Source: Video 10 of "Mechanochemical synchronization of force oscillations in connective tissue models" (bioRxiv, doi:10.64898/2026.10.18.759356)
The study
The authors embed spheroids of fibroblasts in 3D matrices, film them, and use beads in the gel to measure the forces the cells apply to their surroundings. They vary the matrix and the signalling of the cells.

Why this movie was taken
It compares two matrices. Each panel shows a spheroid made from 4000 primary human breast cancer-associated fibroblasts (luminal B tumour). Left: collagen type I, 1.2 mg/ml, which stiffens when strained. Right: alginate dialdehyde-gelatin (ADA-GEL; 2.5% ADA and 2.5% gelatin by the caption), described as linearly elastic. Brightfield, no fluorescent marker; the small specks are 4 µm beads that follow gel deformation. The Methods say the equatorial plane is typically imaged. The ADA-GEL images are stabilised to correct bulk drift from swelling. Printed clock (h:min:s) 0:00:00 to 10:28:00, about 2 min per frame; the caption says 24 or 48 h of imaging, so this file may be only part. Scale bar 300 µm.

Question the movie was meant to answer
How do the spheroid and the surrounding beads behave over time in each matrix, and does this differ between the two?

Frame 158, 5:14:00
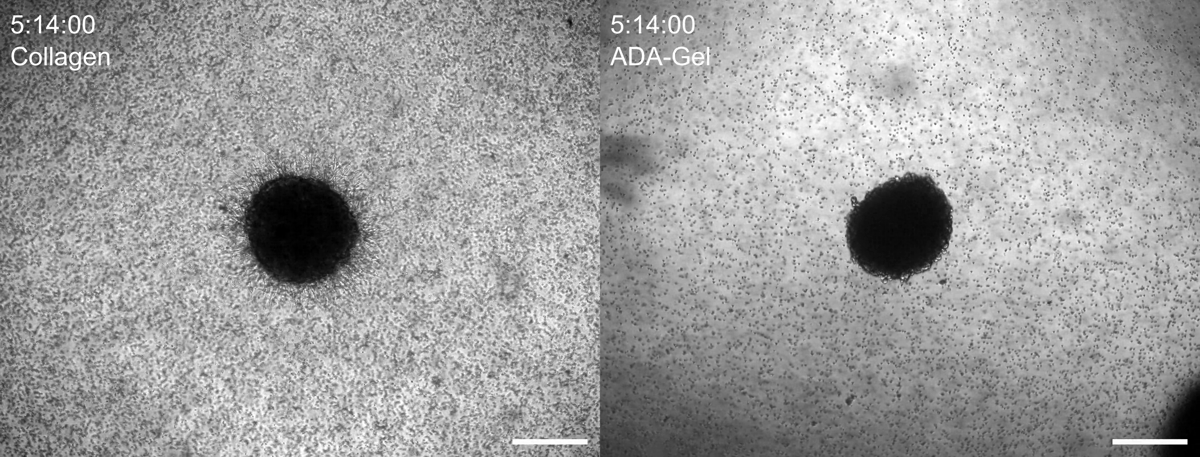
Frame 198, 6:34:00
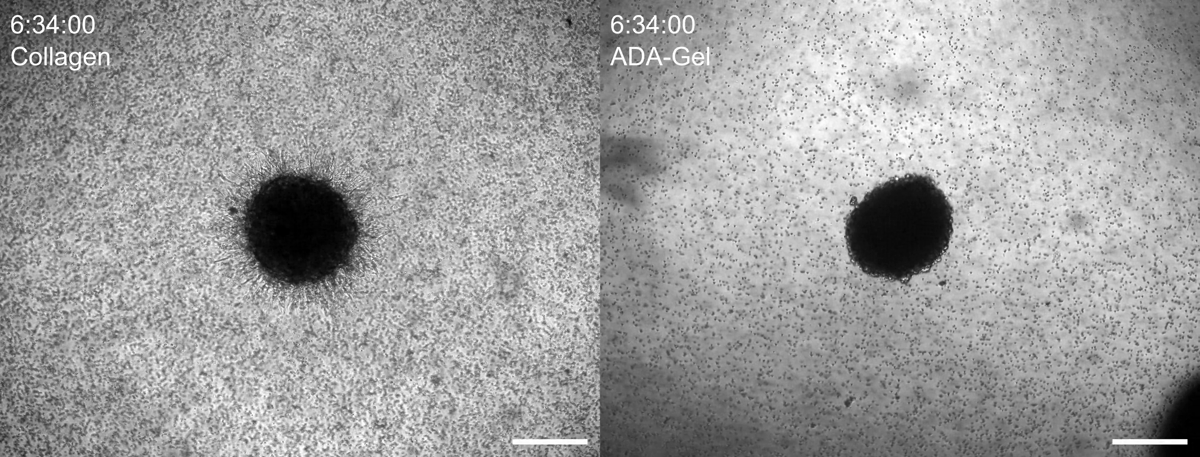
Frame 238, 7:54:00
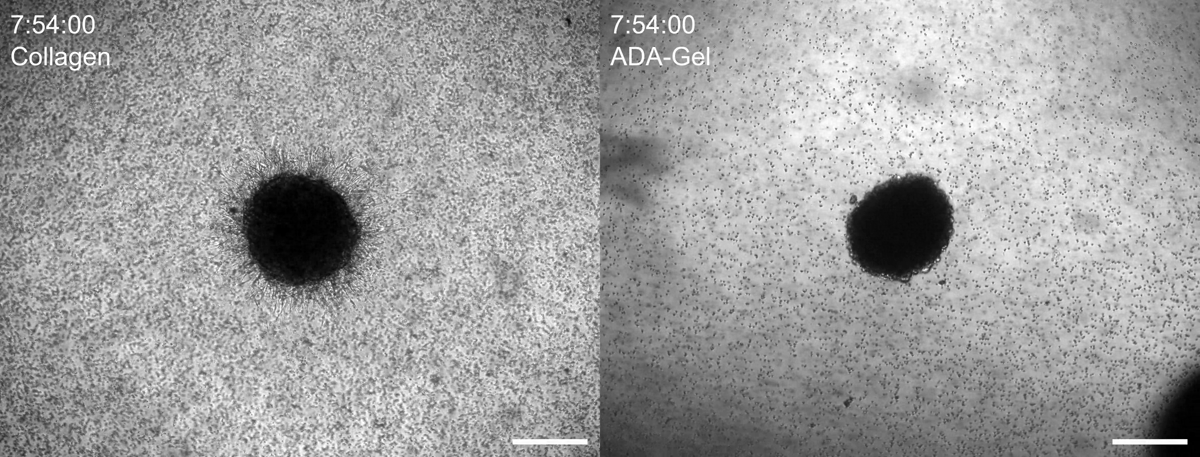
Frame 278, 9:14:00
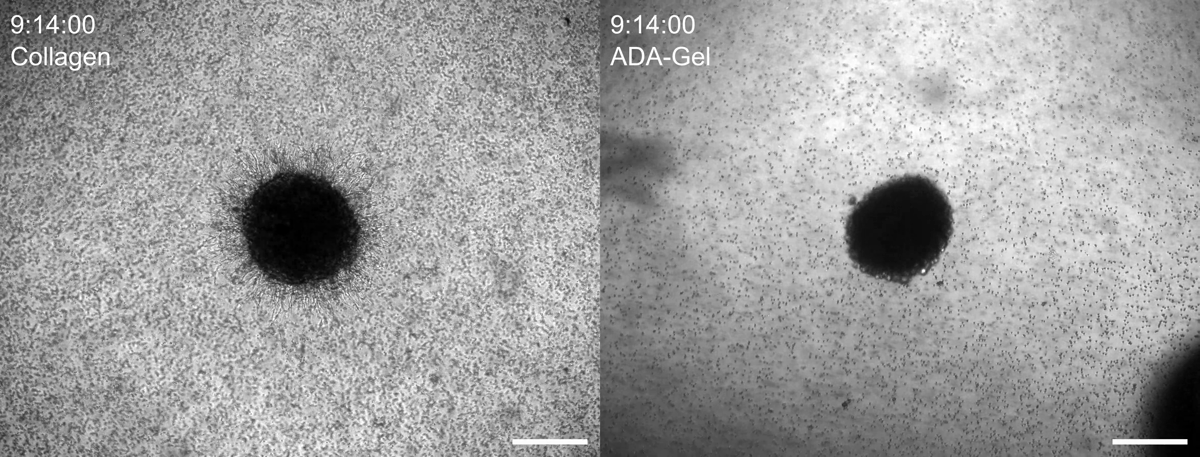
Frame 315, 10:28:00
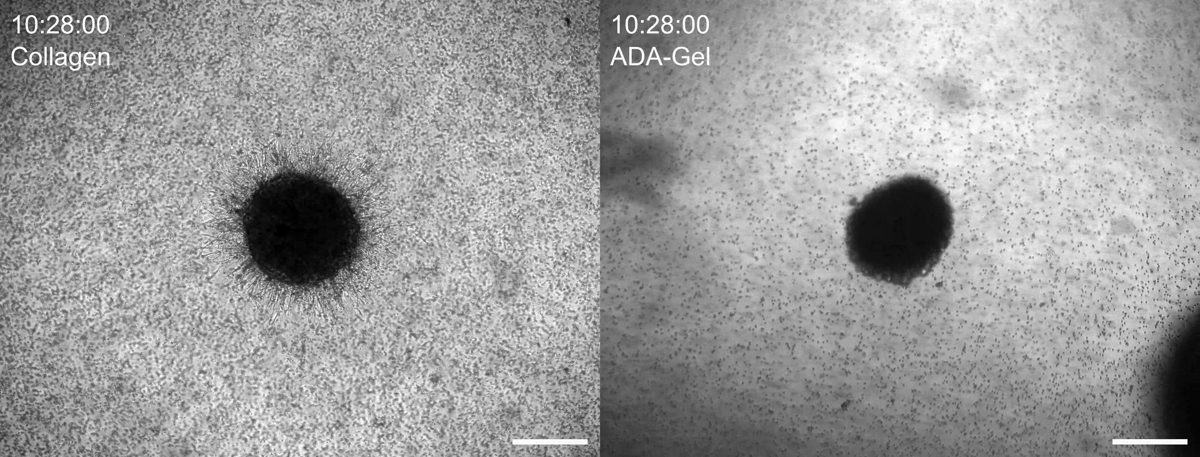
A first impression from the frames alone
The collagen CAF spheroid repeatedly squeezes and then releases as one body. The frame-by-frame measurements in my notes show six events (about 5:00, 5:54, 6:52, 7:44, 9:06 and 9:56). In each, the core narrows by 2 to 9 µm, beads on every side rebound outward by about 2 to 5 µm, and the cells then haul them back over 8 to 30 minutes. The contact sheets are too coarse and sparse to show this. Synchronised twitching is known from luminal B cancer-cell spheroids in collagen, but the background does not mention it for primary fibroblasts. About 4000 cells contracting within one or two frames implies coupling, through cell-cell junctions, a diffusible or calcium signal, or the taut matrix. The trigger is unknown.

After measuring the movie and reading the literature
Fibroblast ball pulses as one in collagen
One ball of tumour fibroblasts in collagen gave six brief squeezes, each followed within minutes by the surrounding gel springing outward on nearly all sides; this is real, and it is the main published finding of the source paper.

What cannot be tested comes first. This movie has no calcium signal, drug or stage log, and two minutes per frame, so it shows neither trigger, nor coupling route, nor true simultaneity.

The observation itself is confirmed in this one collagen spheroid. All six listed events are present. Beads beside the rim step inward in 6 of 6 (0.8 to 4.2 um, against -0.21 +/- 0.11 um in quiet frames), on 88-100% of sides, then recoil outward in 6 of 6 over the next frames before being pulled slowly back. The ten largest dips of core area in the film all belong to these events. By edge radius, however, only three dips stand far above noise; the other three, at 2-3 um, are marginal, and ADA-GEL outlines also dip by 3 um without a bead pulse of that size. The bead motion is the firm evidence. It is greatest at the rim, unlike a magnification step. In ADA-GEL the same tracker finds nothing above 0.09 px, while implanted pulses of 0.10 px and larger are recovered.

The first reader merged two phases: narrowing goes with inward beads, and rebound mostly follows. Even that order is not universal. Two events begin with a small outward step, and in 4 of 6 distant beads already move outward during the squeeze. In SI Video 14, 22 of 22 rebounds widen the core, but only 6 have a resolved inward step first and none shows the near/far split. Release-first therefore stays open as a contributor.

The behaviour repeats in six of six collagen control panels across SI Videos 1, 9, 12 and 14. It is reduced with trametinib (17 events against 55) and, in one panel each, in GelMA and Matrigel, where only small peaks or one isolated jump appear.

None of this is new. Collective force oscillation in fibroblast spheroids is the preprint's title subject. Its text gives a brief rise, rapid fall and slow recovery; Fig 1c plots it; ED Figs 18 and 19 show kymographs and traces; this movie's caption contrasts collagen with ADA-GEL. Coupling is also studied there: calcium and mechanical waves, EGTA weakening the pulses, Gap27 making them smaller but more frequent. The same group described synchronised twitching of luminal B cancer-cell spheroids in 2020.

Verdict: a real event, correctly noticed; coupling is a reasonable inference untested here; nothing left as new.

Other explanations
1. Focus, stage or magnification step: about 1%. Magnification grows with radius; this is largest at the rim. Translation removed. Against me: small background brightness and sharpness changes coincide with some events, and no stage or temperature logs exist; the separate ADA-GEL panel is not proven to be the same acquisition.
2. Collagen slip or rupture alone: about 3%. The paper states no visible fibre rupture; I did not measure that movie.
3. Release of traction as the first step, with core shrinkage partly passive: about 25% as a contributor. For: outward steps before the squeeze at 271 and 296, far beads outward in 4 of 6, only 6 of 22 pulses in SI Video 14 with a resolved inward step. Against: rim beads move inward in 6 of 6 here, by 4.2 um at 272. Needs seconds-scale imaging.
4. Tracking noise: below 1% for beads; up to 10% for the exact core size change in events 149, 176 and 205.

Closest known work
Source preprint (PMC13738475, read in parts by DOI): same movie, cells, gel and event shape.
Nearest earlier paper, opened: PMC7192581 (eLife 2020): synchronised twitching of primary luminal B breast cancer-cell spheroids in collagen, 2-20 uN, about 20 min each, radially symmetric. Same assay and group; differs in the cell label (cancer cells, not fibroblasts); origin left unknown.
PMC3653915 (opened): calcium oscillations linked to small contractions in single myofibroblasts, faster under stress; different scale.
PMC11078555 (opened): pulsating contraction of one tumour explant.
Left as new: nothing for the main finding.

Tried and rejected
Duplicate frames, translation, magnification. ADA-GEL template search and implanted-pulse sensitivity test. ADA-GEL core outline dips of up to 3.2 um near frames 117 and 135 came without a collagen-sized bead pulse (at most 0.13 um/frame), so outline dips of about 3 um alone are not proof of contraction.
The first peak threshold failed on densely pulsing panels. That same first test called small peaks in GelMA-low (9, at most 0.6 um) and one in Matrigel (at most 0.83 um); the revised test, requiring prominence of 1 um, found none. So these gels are reduced, not shown silent. Trametinib panel: 17 events against 55 in its control.
Near/far opposite motion: 0 of 22 in SI Video 14. SI Videos 1, 9 and 12 were decoded at every second frame (about 4 min) and cannot test it.

